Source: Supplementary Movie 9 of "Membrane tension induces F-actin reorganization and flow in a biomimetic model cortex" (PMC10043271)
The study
The authors build a cell-free model of the cell cortex. Purified actin, Arp2/3, VCA (which recruits Arp2/3 to the inner face of the membrane), cofilin, gelsolin and skeletal muscle myosin II are enclosed in giant lipid vesicles, which are placed on poly-L-lysine-coated glass. They ask how membrane tension and myosin-generated stress affect each other.

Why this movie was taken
It follows myosin in one actomyosin liposome on a coverslip coated with 2 mg/ml poly-L-lysine. Left panel: transmitted light, whose contrast depends partly on the refractive index difference between inside and outside. Right panel: fluorescence, actin red and myosin green; overlap looks yellow. Myosin is encapsulated with blebbistatin, an inhibitor of its ATPase, which is deactivated with 488 nm light before each image. The printed clock runs from 0.0 to 33.5 min over 68 frames, about 0.5 min apart. Scale bars 10 µm.

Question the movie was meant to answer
Do the movement of myosin, the actin signal and the transmitted-light appearance of the liposome change over time, and if so, when and where?

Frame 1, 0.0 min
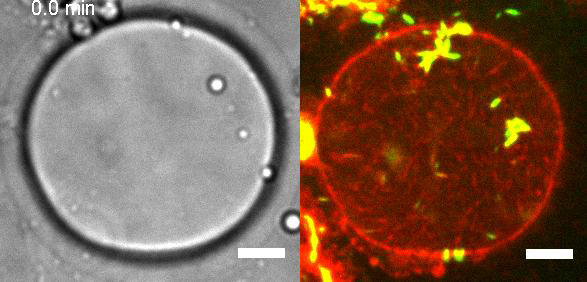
The system is a stripped-down cell cortex inside a giant liposome about 50 µm across. VCA at the inner membrane face activates Arp2/3, which nucleates a branched actin shell; cofilin and gelsolin sever and cap filaments, keeping the actin turning over. Skeletal muscle myosin II assembles into bipolar filaments that pull on actin once light inactivates blebbistatin, so the first exposures effectively switch the motor on. Poly-L-lysine is positively charged and should hold the membrane to the glass, flattening the vesicle and raising membrane tension. The experiment asks how that tension and myosin stress act on each other.

At the start, actin already lines the membrane as a thin, nearly continuous shell, with faint short filaments or bundles across the interior. Myosin is unevenly distributed: a few large aggregates overlap actin, one near the membrane and one further inside, among smaller rod-like assemblies. One frame cannot show whether they move. The round outline shows no gross contraction, and the strong transmitted-light edge indicates that the inner and outer solutions still differ in refractive index, so the membrane is probably retaining its contents. Actin and myosin also lie outside, probably spilled from ruptured liposomes, so external signal should not be read as this vesicle's cortex.

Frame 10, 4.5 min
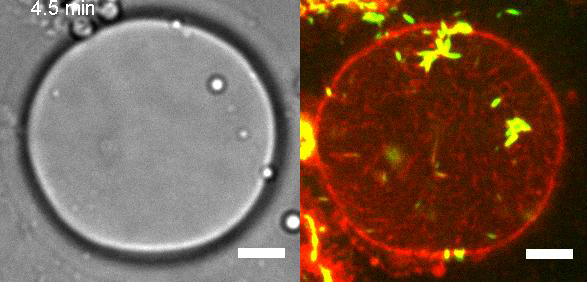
The actomyosin cortex stays mechanically quiet over these 4.5 minutes, despite about ten rounds of 488 nm light that should have released myosin from blebbistatin. The large aggregate near the membrane, the one further inside and the single rods nearby all keep their positions and orientations, with no steady drift toward one another or toward a common point. Such large assemblies do not even wander, so they are probably anchored to the actin network or the membrane rather than floating freely.

The actin shell remains continuous, without a visible gap or flow, and the vesicle keeps its outline and strong transmitted-light edge, so there is no sign of bulk leakage. Myosin may be pulling without moving because the adhesion-tensed membrane and crosslinked actin balance its force. Incomplete inactivation of blebbistatin, or too little active myosin, would look the same; stillness alone does not measure stress.

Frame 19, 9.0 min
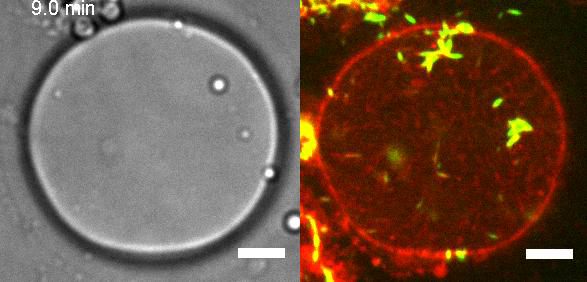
The actomyosin cortex is still not contracting. The large myosin aggregates and single rods keep their spacing and orientation relative to the actin shell. The only displacement is a shift of about half a micrometre shared with material outside the liposome, which is stage drift rather than myosin transport.

This stillness now spans about 19 rounds of 488 nm light. Skeletal myosin II strokes in a fraction of a second, so motor speed should not limit movement over nine minutes. Repeated exposure makes too little blebbistatin inactivation a less likely explanation, though not an excluded one. A force balance remains plausible: adhesion probably keeps the membrane taut, and the attached actin network resists the pull. In similar liposomes a cortex built by Arp2/3 alone, without cofilin or gelsolin mentioned in the recipe, barely contracts after light activation, because dense branching and links to the membrane damp myosin (PMC11236970).

The actin signal inside has dimmed by roughly a sixth, without a gap or local depletion. The shell and the spilled actin outside dim by a similar fraction, so bleaching is enough to explain it and net disassembly need not be invoked. The transmitted-light edge stays strong, so the refractive index difference persists and bulk leakage is unlikely.

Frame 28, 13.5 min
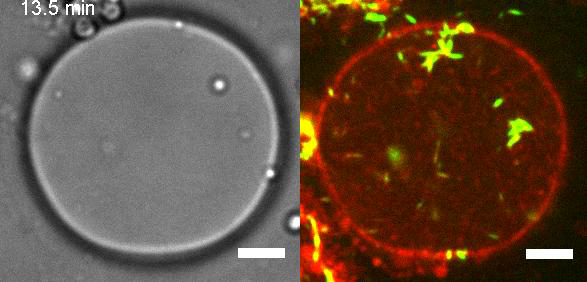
The actomyosin cortex remains stalled through about 28 rounds of 488 nm light. Both large myosin aggregates keep their shape and their distance from the actin shell, and the smaller rods hold their orientations, so the network is neither flowing nor gathering myosin to a focus. A particle drifting in the outside solution moves several micrometres meanwhile, a reminder of how far unattached material can travel, although it is in a different medium. This fits myosin being held by actin or the membrane, but cannot tell balanced pulling from inactive motors.

The actin shell stays continuous. The interior signal is now about a quarter lower than at the start, but the shell and the spilled actin outside have lost about as much, so bleaching accounts for it. The transmitted-light rim looks less bright mainly because the whole panel has darkened; relative to its background it is nearly unchanged around the membrane, and the dark outer band persists. The liposome is therefore still holding its solutes. One blurred myosin patch has sharpened in place while an internal spot in transmitted light has faded, so a slow focus shift is likely, or that patch is creeping toward the focal plane.

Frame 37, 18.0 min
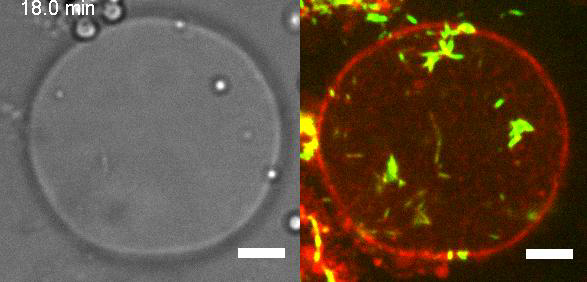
The liposome has become permeable, and part of its actomyosin network has begun to move. The transmitted-light contrast holds until 16.0 min, is just beginning to fall at 16.5, has lost about a third by 17.0 and about 60% by 18.0. It falls together all around the membrane, while nearby particles stay sharp and the outline barely changes, so solutes are probably exchanging through a membrane pore, without collapse or a focus shift. In another liposome of this study the contrast is lost in the same way while the actin shell visibly opens; no opening is visible here.

The blurred myosin patch starts shifting at 16.5 min and travels about 3 µm, nearly all of it by 17.0, sharpening as it enters the focal plane. It moves outward, toward the neighbouring cortex, not toward the centre. The far half of the thin myosin strand in the middle also swings into focus at 17.0, and further actomyosin appears between the patch and the cortex, whereas the two large aggregates hold still. One side of the network has therefore shifted partly in depth. A pore would release membrane tension, perhaps letting myosin stress win the force balance; contraction could instead have opened the pore, or outflow and flattening could be carrying the network. The two onsets fall in the same half minute, so the movie cannot order cause and effect.

The actin haze inside drops by about 15% between 16.0 and 17.5 min while the shell keeps its brightness and stays continuous. Bleaching alone should dim both, so soluble actin is probably escaping too, or less out-of-focus actin lies above and below.

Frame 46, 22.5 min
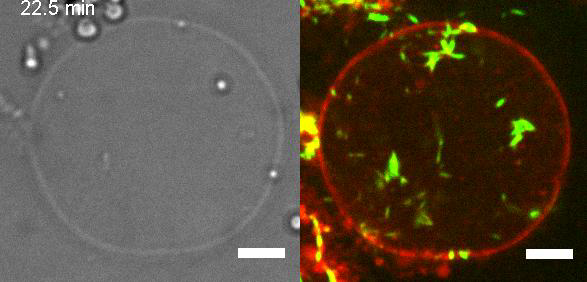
The liposome is finishing its exchange of solutes with the outside solution. The dark band around the membrane and its bright edge lose most of their remaining contrast by about 20 min, then level off to a thin, weak rim. The refractive index difference is therefore nearly gone, fitting exchange through a pore or other leak, though no pore is visible. Shape and size are nearly kept, probably with help from the actin shell and adhesion.

The earlier burst of actomyosin movement has not become contraction. The large aggregates, rods and displaced patches hold their spacing apart from shared drift. On the side opposite the bright external debris, a small myosin patch by the cortex brightens and sharpens steadily, and a thin curved strand and faint filaments become visible beside it. Several neighbouring structures sharpening together suggests that this part of the network is settling into the focal plane, though the patch could also be compacting. Stalling suggests a brief relaxation or leakage flow, or a new force balance.

The actin haze inside continues its sharp fall until about 19.5 min, to roughly a third below its level at the start of the leak, while the shell loses only about 5–10% and stays continuous. The fall then slows together with the loss of contrast. Bleaching alone does not explain such a step, so soluble actin probably left through the leak; less out-of-focus light from a flattening vesicle, or depolymerisation, could contribute.

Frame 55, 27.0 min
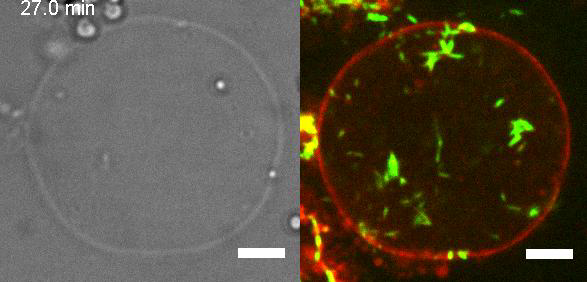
The permeabilised liposome has settled into a new, mostly quiet state, and the burst of actomyosin movement near 16.5 min has not resumed. Both large myosin aggregates, the rods and the recently displaced patches keep their spacing, while unattached particles outside still wander by micrometres. The small patch by the cortex dips briefly at 23.0 min but then keeps brightening to 27.0, and the filaments beside it grow clearer. The shell's section widens at the same time by about 0.4 µm, most on that side. The vesicle is probably spreading slowly on the glass now that trapped volume no longer holds it back, bringing more of the network into the focal plane; a slow focus shift could mimic part of this.

The transmitted-light rim stays thin and weak, as expected once the inner and outer solutions have nearly equalised; it cannot tell whether the leak is still open. Loss of ATP through the leak is a possible reason for the stillness, but in a similar liposome system the outer buffer itself carried 2 mM ATP (PMC11236970), so rigor is a weak explanation if the same buffer was used here. A balance of forces or few active motors would look the same.

The actin shell remains continuous and nearly round, so losing the solute difference has not dismantled it. The further dimming of the interior haze is matched by the spilled actin outside, so bleaching is enough to explain it.

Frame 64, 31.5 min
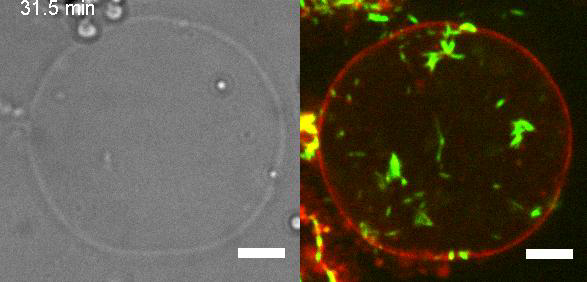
The permeabilised liposome remains quiet as a whole, but one small myosin rod inside the cortex breaks the stillness. It holds its place beside a neighbouring strand until about 28.5 min, lies about 3 µm inward at 29.0, is back within about a micrometre at 29.5, and is out again by 2–3 µm at 30.0. It then keeps swinging over 1–3 µm, with changing brightness and apparent shape. Its neighbour does not follow and the large aggregates hold still, so this is not network contraction. A rod that goes out and returns is probably still tethered at one end and fluctuating thermally after losing a weak attachment. Short motor-driven steps are possible, but one rod cannot show whether myosin is still active. A second rod entering focus could also mimic part of the shift.

The actin shell remains continuous and nearly round, and the transmitted-light rim stays weak without recovering. The solute gradient has therefore not been rebuilt. The section widens slightly further, so slow spreading on the glass probably continues. With tension probably relieved by the leak, the lack of collapse suggests that adhesion and the actin shell still support the vesicle, or that myosin stress is now low.

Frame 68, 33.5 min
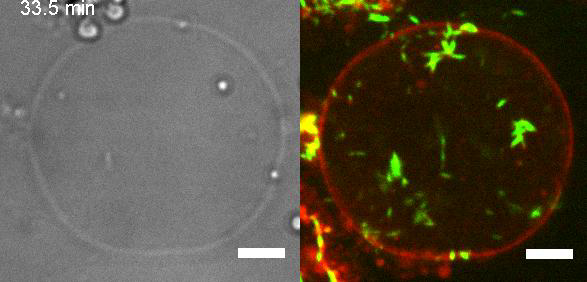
The permeabilised liposome ends the movie mechanically quiet, still without visible rupture. Both large myosin aggregates, the displaced patches and the strands along the cortex keep their spacing. Only weakly held pieces move: the small rod near the cortex swings back about 2 µm toward its earlier place by 33.0 min and fades, with a second faint spot appearing near it, and the thin myosin strand in the middle loses its slight kink by 32.0 min and stays nearly straight. Thermal motion of flexible, partly tethered pieces explains this as well as a motor pull. The actin shell stays continuous and round; its slightly broader, softer look at the end is probably focus. The transmitted-light rim does not recover.

Over the whole movie, the system changed abruptly once: from 16.5 min the refractive index contrast collapsed within minutes, part of the actin haze was lost, and one side of the actomyosin shifted about 3 µm toward the cortex. A slow widening of the section followed. That timing fits adhesion-generated tension and myosin stress jointly favouring a leak, but does not establish it. Myosin did not then contract the shell, perhaps because motors were inactive, the branched and adhered shell resisted, or the contents were diluted.

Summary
This liposome models a cell cortex: VCA and Arp2/3 build a branched actin shell under the membrane, cofilin and gelsolin sever and cap it, and myosin II pulls once light inactivates blebbistatin. Poly-L-lysine adhesion should tense the membrane. From 0.0 to about 16 min the system stays mechanically quiet. The large myosin aggregates hold position, actin dims everywhere as bleaching would make it, and the transmitted-light contrast holds, so the vesicle retains its solutes.

From 16.5 min one actomyosin patch moves about 3 µm outward, toward the cortex, and neighbouring material comes into focus. Contrast is a third lower by 17.0 min, 60% lower by 18.0 and level near 20 min, so the membrane has probably become permeable. The interior actin haze drops in the same minutes, while the shell barely changes. Up to 33.5 min the contrast does not recover, the section widens slowly, and the large aggregates and continuous shell remain. Adhesion tension and myosin stress may together have opened a pore. Myosin did not contract the shell afterwards, perhaps because motors were inactive or the branched, adhered shell resisted.

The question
Yes, all three change. Myosin moves mainly from 16.5 to 17.5 min, in the region between one interior patch and the neighbouring cortex, with part of the central strand also swinging into focus; the large aggregates do not move. Later, a small patch by the opposite cortex sharpens slowly and one loose rod swings to and fro from 29.0 min. Interior actin haze falls gradually before the leak, then by about a third from 16.5 to 19.5 min. Transmitted-light contrast collapses around the whole membrane from 16.5 to about 20 min. Compare 16.0, 18.0 and 20.0 min.

The movie answers when and where clearly for transmitted light, and fairly well for the actin step. Myosin moves partly in depth, so its path is incomplete. The movie does not show whether myosin movement caused the leak or followed it. That requires faster imaging and motor-inactive and low-adhesion controls. Light is a further suspect, because blue light makes blebbistatin generate reactive oxygen species (PMC4886532), which might damage lipids; equal exposure without myosin would test this.

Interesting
1. The section widens by about 1.6 µm in all, about two thirds of it after the leak begins, mainly between 20 and 31 min and on the side facing away from the bright debris, while nearby myosin enters focus. Freed from its volume constraint, the vesicle may be flattening and spreading on the glass. Confidence is low to moderate, because a focus shift would look similar. Confocal stacks with a membrane dye would measure volume and contact area.

2. Before the leak, interior actin, shell and external spilled actin dim by similar fractions, as bleaching predicts. They part only at the leak, when the haze falls by about 32% in three minutes and the shell by about 5%. Soluble actin probably escaped while membrane-bound actin stayed. Confidence is moderate for loss and lower for escape, since flattening also removes out-of-focus light. A labelled inert protein inside, with external actin as a bleaching reference, would separate these.

3. Contrast decays with a time constant of about 70 s without collapse. For a roughly spherical vesicle losing sugar-like solutes by diffusion, this implies openings totalling about a micrometre across at most, perhaps stabilised by actin. Confidence is low, because pores may be multiple or transient and outflow would speed the exchange. Dextrans of graded sizes would test pore size. ATP loss is a weak reason for the later stillness, since a similar system had 2 mM ATP outside (PMC11236970); adding ATP would still test it.

